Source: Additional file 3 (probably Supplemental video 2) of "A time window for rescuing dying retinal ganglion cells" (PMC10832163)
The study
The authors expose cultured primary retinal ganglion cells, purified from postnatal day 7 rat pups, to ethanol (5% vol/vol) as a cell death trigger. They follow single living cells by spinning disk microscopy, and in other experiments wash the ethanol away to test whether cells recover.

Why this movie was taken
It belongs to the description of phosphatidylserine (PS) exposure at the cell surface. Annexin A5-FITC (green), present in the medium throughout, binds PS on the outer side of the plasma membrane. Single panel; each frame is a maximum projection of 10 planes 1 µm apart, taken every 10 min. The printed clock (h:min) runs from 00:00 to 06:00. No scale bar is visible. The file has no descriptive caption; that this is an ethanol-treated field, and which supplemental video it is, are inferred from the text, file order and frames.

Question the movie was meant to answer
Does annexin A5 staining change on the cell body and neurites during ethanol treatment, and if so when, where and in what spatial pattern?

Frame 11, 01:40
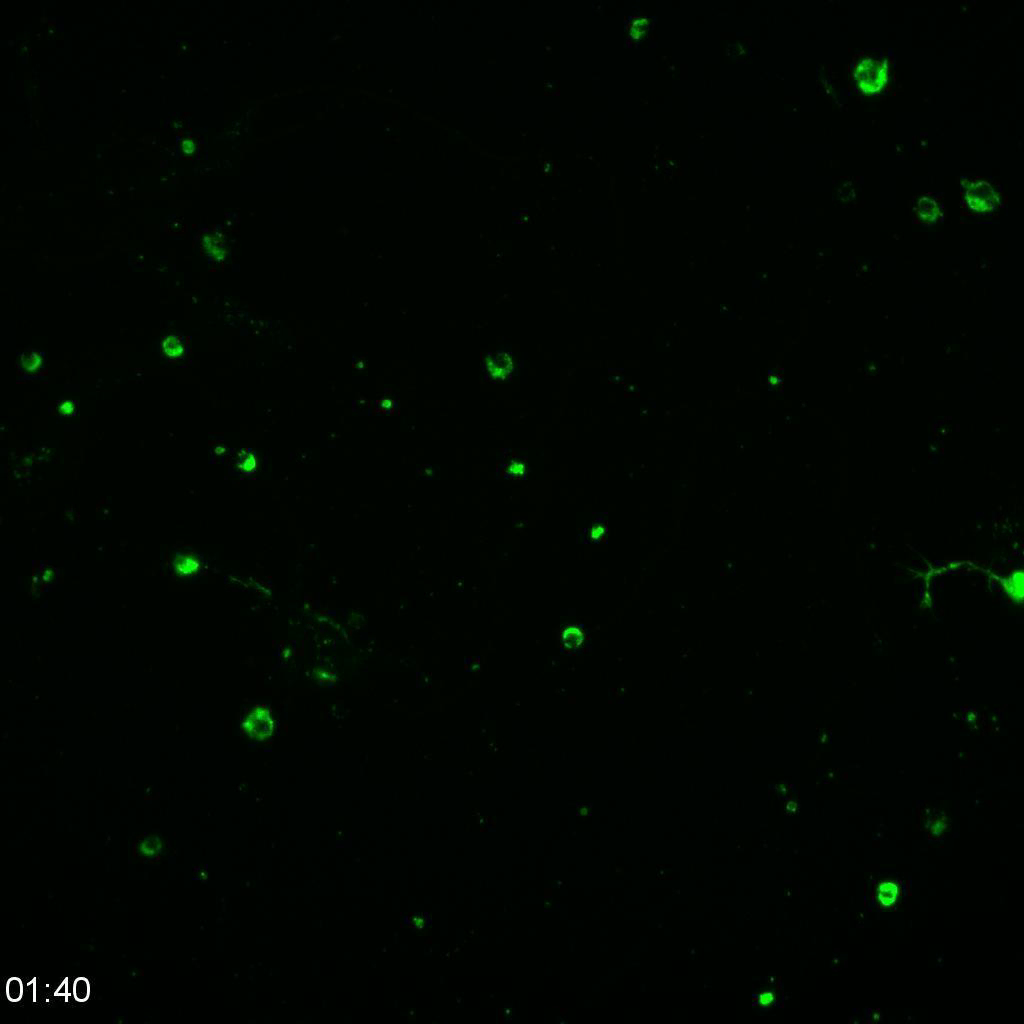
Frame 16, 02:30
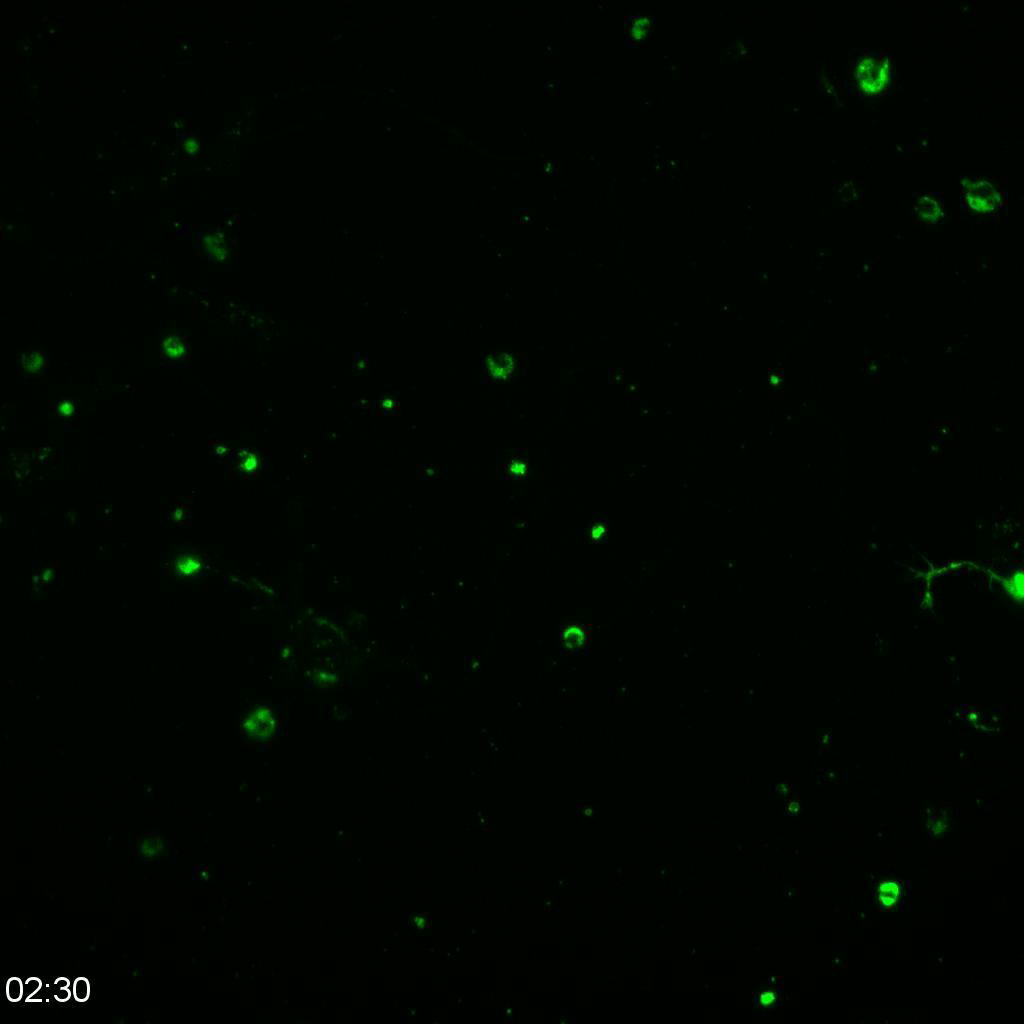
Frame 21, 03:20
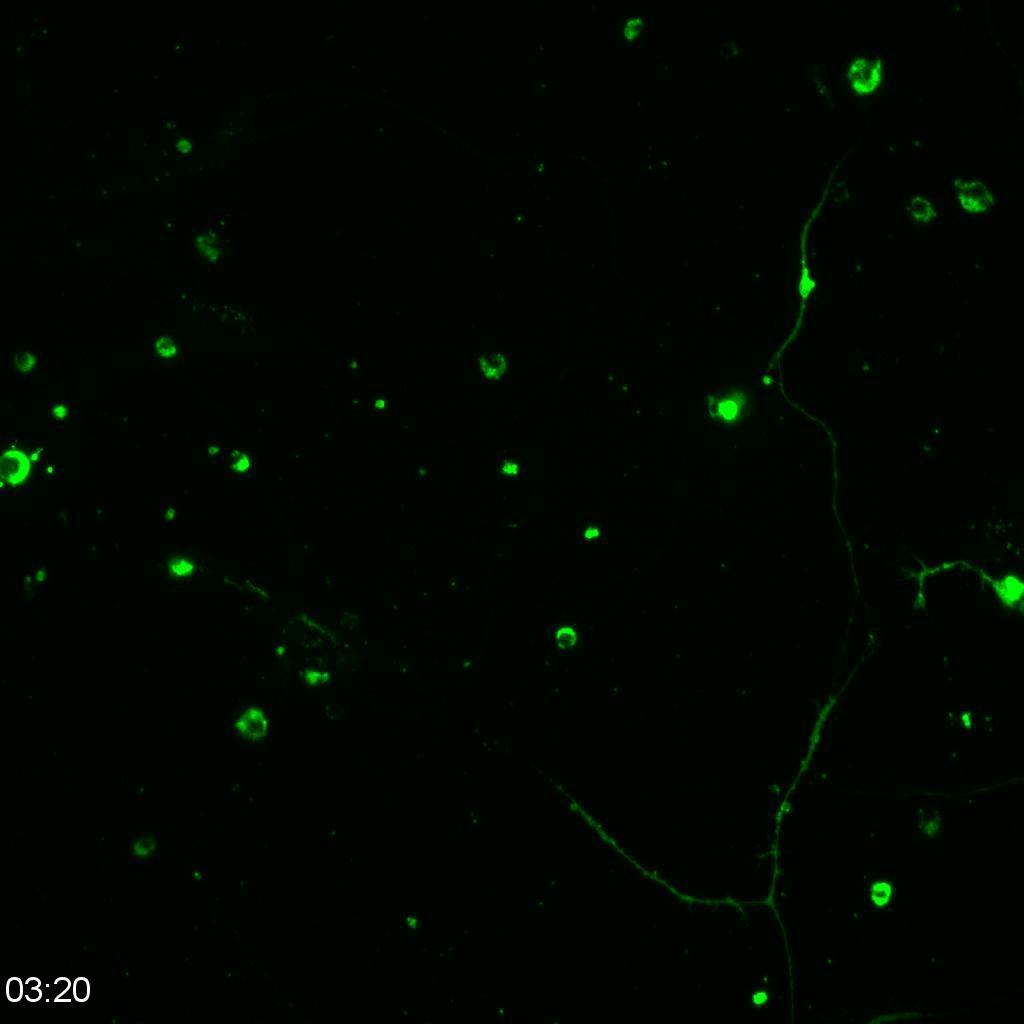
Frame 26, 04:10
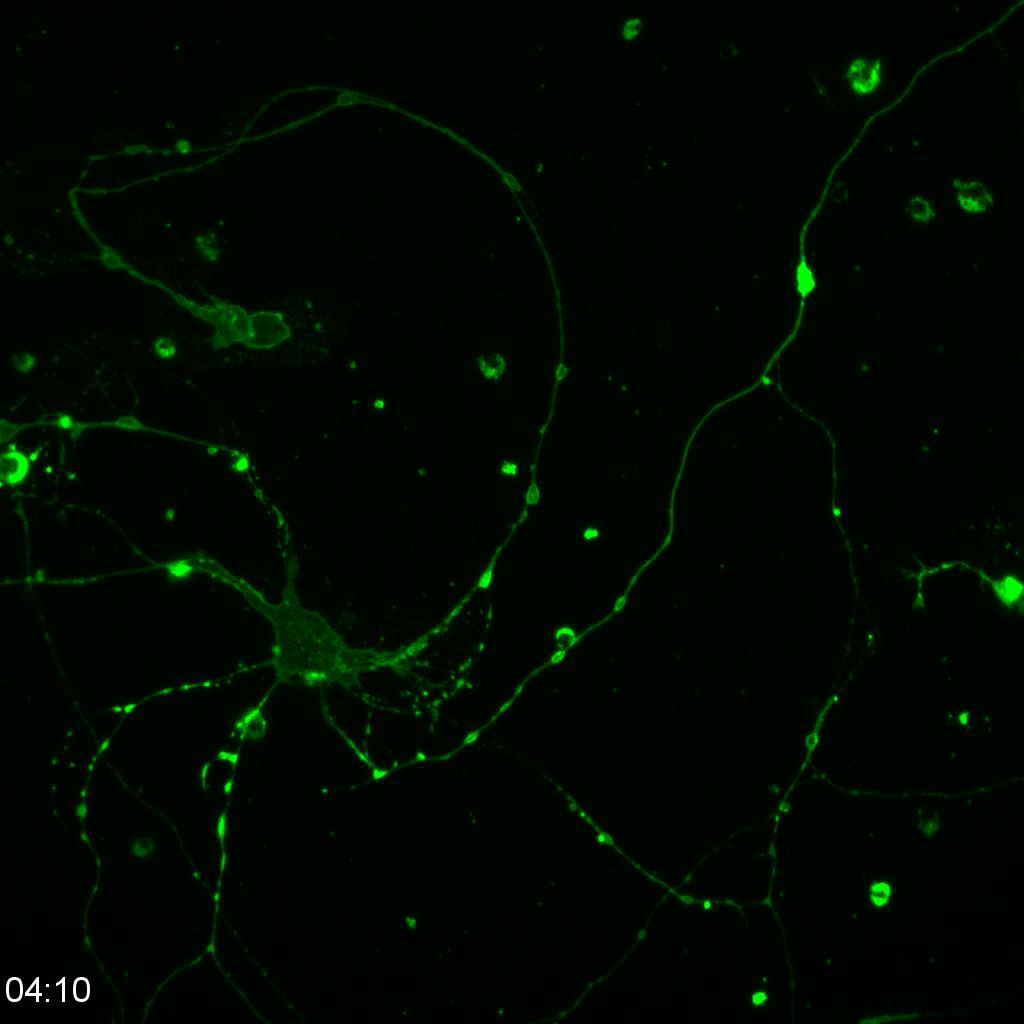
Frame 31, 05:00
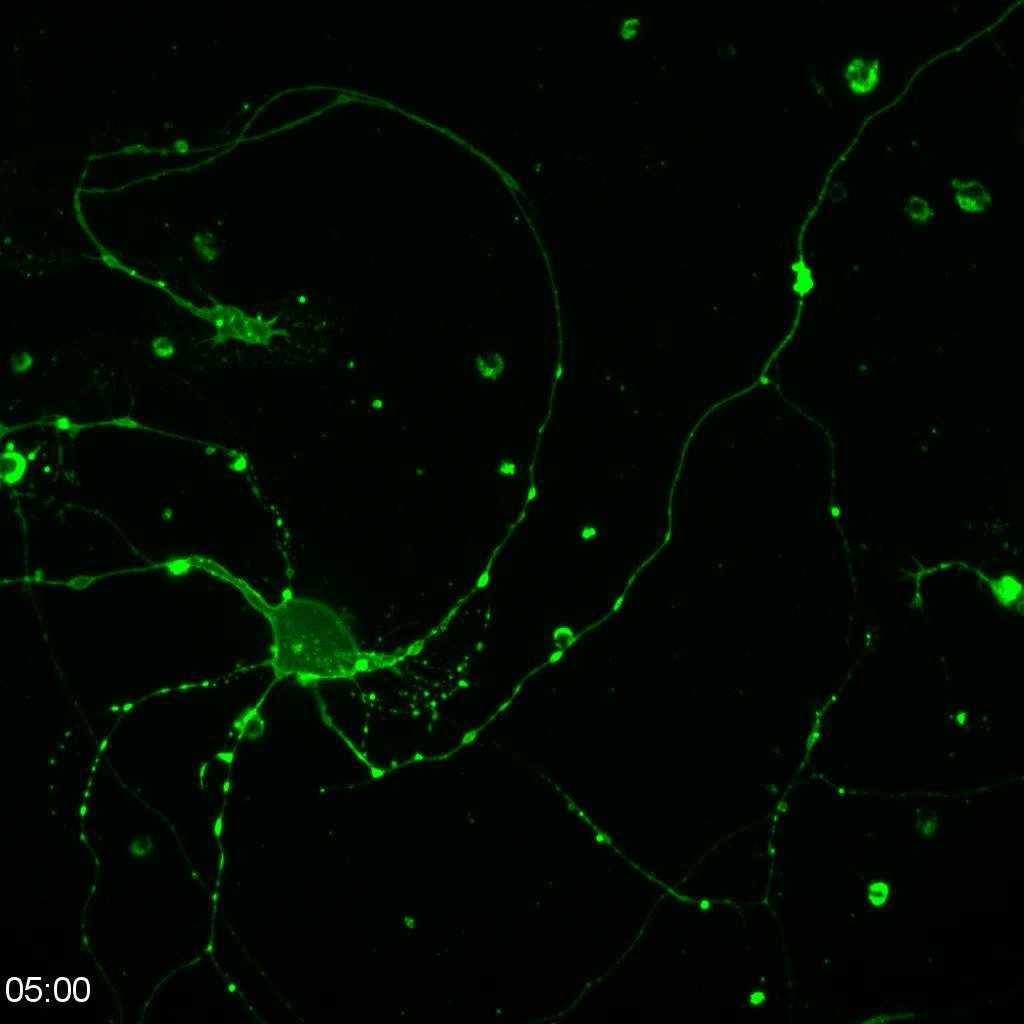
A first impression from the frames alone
A neurite binds annexin faintly at 02:50, loses it, then becomes stably positive about 50 min later. Frames: a faint stretch appears at 02:50, is not evident at 03:00 to 03:30, and a long faint neurite in the same area is positive from about 03:40. Established: surface PS can be pulled back by flippases while ATP lasts. Inference: this may be a failed first exposure that the neurite repaired under continuing ethanol before failing for good, so reversal would not need washout. The 10-plane projection makes a small focus shift a weaker explanation, but the signal is near background.

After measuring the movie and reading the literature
Dying neurite briefly stains, fades, then stains permanently
In one stretch of one thin neurite, in one of two ethanol-treated retinal neuron fields, a cell-death marker appeared, mostly faded within 20 to 30 minutes with no documented washout, and returned for good about 50 minutes after it first appeared; why it faded is untested.

This rests on one event, and the tests that would settle its cause (raw z planes, bright field, faster sampling, ATP or flippase manipulation) cannot be run on the deposited files. The one test of repetition came out against it: 0 of 17 positive segments in the other treated movie, against 1 of 17 here.

A stressed neuron can expose phosphatidylserine, which annexin A5 marks in green. The source paper treats exposure as the stage from which ethanol-treated retinal ganglion cells do not recover. One neurite stretch at lower left is less orderly. Along about 155 px the signal was under 0.5 levels in frames 1-17, 4.66 at 02:50, then 2.27, 1.44 and 1.78, then 3.88 at 03:30 and 9.23 at 03:40, and stayed high. The first reader's pattern is right, but the stain fell by about 69% rather than vanishing.

Several checks support it. Medians of static bodies, 169 of them faint, stay near 1.00. The line keeps its path within about 1 px. A neighbour that lit up at the same frame rose steadily, which argues against a misplaced frame; this matters because frame 17 duplicates frame 15, so onset lies between 02:30 and 02:50. The first episode was strongest in the upper part of the tracked stretch, whereas the second rose first near the field bottom.

Several measurements count against it. Two small puncta beside the line fluctuate up to about twofold, so local focus or compression could add to the change. The profile of frame 18 matches frames 22-24 poorly (r = 0.02, 0.11, 0.26), which keeps two bundled neurites possible. In frame 23 the far upper-left end also begins to light, so the second rise may not come from one direction.

What is seen is annexin signal rising, falling and rising. Retrieval of lipid by flippases, shedding, or a bundle partner breaking up are all untested, and ethanol's presence throughout is inferred.

Fig. 1B shows this field but skips 02:50 and 03:00. Fig. 2 and the supplement do not show the event. Fig. 3 has other annexin series and was not opened. The nearest paper opened, PMC8910107, reports reversal in ethanol-treated PC12 cells after washing. What is left as new is a partial fall on one retinal neurite without documented washout, not found in the searches made. It does not contradict the paper's survival result, since the stretch became lastingly positive. I call it a single new case of a known kind.

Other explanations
1. Two bundled neurites: one exposes first and breaks up, the other exposes at 03:40. For: beaded remnants in frames 19-21, poor profile match between episodes. Against: centre line within 1 px and similar width. Not excluded, about 0.2.
2. Shedding or uptake of labelled membrane rather than lipid retrieval. For: puncta remain as the line fades. Against: no clear vesicle field. A mechanism variant of the main reading; not excluded.
3. Local axial movement or focus. For: projection only, field shifts, two nearby puncta fluctuate. Against: bright body at (204, 875) steady, lateral path unchanged. About 0.12.
4. Codec handling of faint signal. For: blocky rendering, individual faint bodies spread 0.74-1.45. Against: medians near 1.00, fall coherent along 155 px and spread over three frames. About 0.1.
5. Frame out of order. For: duplicated frames exist. Against: neighbour monotonic through frames 18-20, stage coordinates fit. About 0.03.
6. Bleaching: static bodies do not fade; rejected.

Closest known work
Nearest opened paper: PMC8910107 (opened in part). Same group, 5% ethanol and annexin A5 on PC12 cells; exposure on cell bodies returns to baseline within 20 h after washing, and it cites reversible exposure in degenerating DRG neurons. Same: reversible PS in this stress model. Left as new: a partial fall within 20-30 min on one neurite stretch of a primary RGC, without documented washout, followed by lasting exposure.
Others:
- PMC10832163 (source, opened): RGCs do not survive after PS exposure; two-route idea quoted from others.
- PMC11914776 (opened in part): less PS exposure in ischaemic neurons through Tmem30a, cites reversible exposure at low glutamate; population measures, stimulus lifted or drug given.
- PMC6214901 (opened in part): axonal PS exposure separable from degeneration, linked to energy state; no transient-then-lasting event in passages read.
- PMC8448818 (opened in part): PS on rat RGC axons after Ca ionophore; no reversal in passages read.
- PMC8612704 (opened in part): passages returned did not bear on reversal.
- PMC5501695 (search result only): PS-bearing vesicle release, relevant to shedding.

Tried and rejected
- Pixel scan for rise-fall-rise: hits in all three movies, the negative control included, among them the clock and other sites not examined one by one; too unspecific to count. It flagged this stretch at frame 18.
- Segment survey: 3 hits of 17 in the main movie, 1 of 17 in MOESM4, 0 of 0 in MOESM2. It covers only some neurites. Tracing: right neurite 0.98, 0.92, 1.26, then 10.8 in frames 18-21, no clear fall; MOESM4 about 1 level and flat, then 8.4. The hit at (611, 874) was a shallow later drift (3.6 to 2.0) and was not traced.
- Focus, bleaching, codec and frame order as full explanations: not favoured, but local axial movement and codec effects are not excluded, because two nearby faint puncta fluctuate.
- My earlier draft called all lower-left puncta steady; a check shows this holds for the bright body only.

